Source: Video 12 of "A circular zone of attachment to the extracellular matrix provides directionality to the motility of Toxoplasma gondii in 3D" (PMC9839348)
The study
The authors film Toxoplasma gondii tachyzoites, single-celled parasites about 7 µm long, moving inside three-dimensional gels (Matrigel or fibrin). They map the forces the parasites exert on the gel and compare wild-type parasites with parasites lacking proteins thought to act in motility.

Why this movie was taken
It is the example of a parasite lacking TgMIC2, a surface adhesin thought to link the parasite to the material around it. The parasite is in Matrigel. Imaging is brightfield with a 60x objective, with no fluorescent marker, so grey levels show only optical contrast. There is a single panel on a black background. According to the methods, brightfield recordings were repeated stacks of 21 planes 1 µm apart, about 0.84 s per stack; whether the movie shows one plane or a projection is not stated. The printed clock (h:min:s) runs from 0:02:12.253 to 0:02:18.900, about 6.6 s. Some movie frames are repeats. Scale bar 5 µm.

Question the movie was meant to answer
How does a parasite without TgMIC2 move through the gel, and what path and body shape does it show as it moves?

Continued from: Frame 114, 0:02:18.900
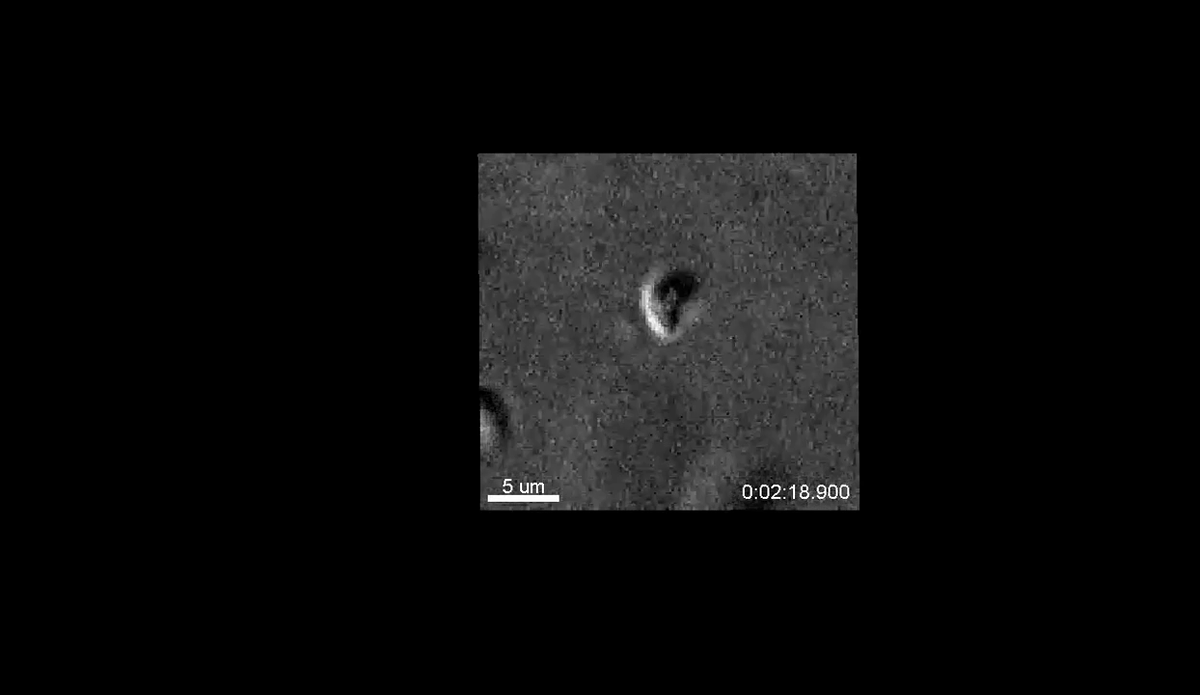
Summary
A tachyzoite glides when myosin A drives actin rearward beneath its membrane and adhesins transmit that flow to the matrix, while cortical microtubules help keep the cell curved. This parasite lacks TgMIC2, yet it moved a net 5 µm or so in 6.6 s, somewhat less than a full body length. It did not move detectably until at least 0:02:13.65, so it then averaged about 1 µm/s in view. By 0:02:14.4 its narrow end was advancing. From 0:02:15.1 to 0:02:16.5 its rear followed around a bend, and by 0:02:18.2 its long axis had turned through roughly 70-80°. It then made a step of about 1.7 µm (0:02:18.55) and slowed as its front veered (0:02:18.9). The same end led throughout and can be followed from image to image, so it is probably the apical end. The neighbour and gel stayed still. Other adhesins probably supplied traction, but the movie shows only movement.

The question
The movie answers partly. It clearly shows that this parasite moves forward without TgMIC2, pausing, turning and advancing rapidly (0:02:14.352 to 0:02:18.900). Its path in view is a sharp bend followed by a straighter run. Its shape goes from hooked crescent to near right-angled C (0:02:15.751), half-moon (0:02:17.151 to 0:02:18.200) and short crescent curved the opposite way (0:02:18.900). That last reversal could be rolling, but no full corkscrew turn is shown.

No lasting constriction is resolved at any point. This matters because two companion brightfield movies of parasites not labelled as knockouts (Videos 3 and 9) show a waist that divides the body into lobes and persists for seconds as the cell slides through it. A waist that deep and lasting should have been visible here at one image per 0.7 s; a brief or shallow one, or one out of the imaged plane, could be missed. One cell cannot show that TgMIC2 loss removed the constriction or caused the sharp turn. In other work, MIC2-null parasites start moving less often in 3D and average somewhat slower, but reach wild-type maximum speeds (PMC5473411), which fits the stall and burst here.

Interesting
1. The convex side switches relative to travel between 0:02:18.200 and 0:02:18.900. A curved, stiff cell rolling about half a turn would do this, so corkscrew motion may persist without TgMIC2. Low confidence, because the switch falls between two images and bending or tilt could mimic it. Test: faster volumetric imaging with a marker on one side of the cortex.

2. Progress is uneven, with a stall, modest steps and a burst of about 2 µm/s or slightly more. Grip without TgMIC2 might engage and slip intermittently. Low confidence, since wild-type cells also speed up, slow and pause (PMC3906025) and the stacks are slow. Test: compare speed fluctuations with wild-type and complemented parasites while tracking beads in the gel for traction.

3. This parasite rounds a sharp bend without the waist seen in Videos 3 and 9. The inner notch at 0:02:15.751 indents one side only and is gone by 0:02:16.451, so a fold or edge contrast at the bend is likelier than a ring. If a ring of attachment normally holds the body to one point in the gel, losing it might leave the heading less constrained; this is a guess from one cell. Test: image a membrane label and fluorescent matrix together in many mutant and wild-type cells, scoring waists, inward matrix displacement and path straightness.

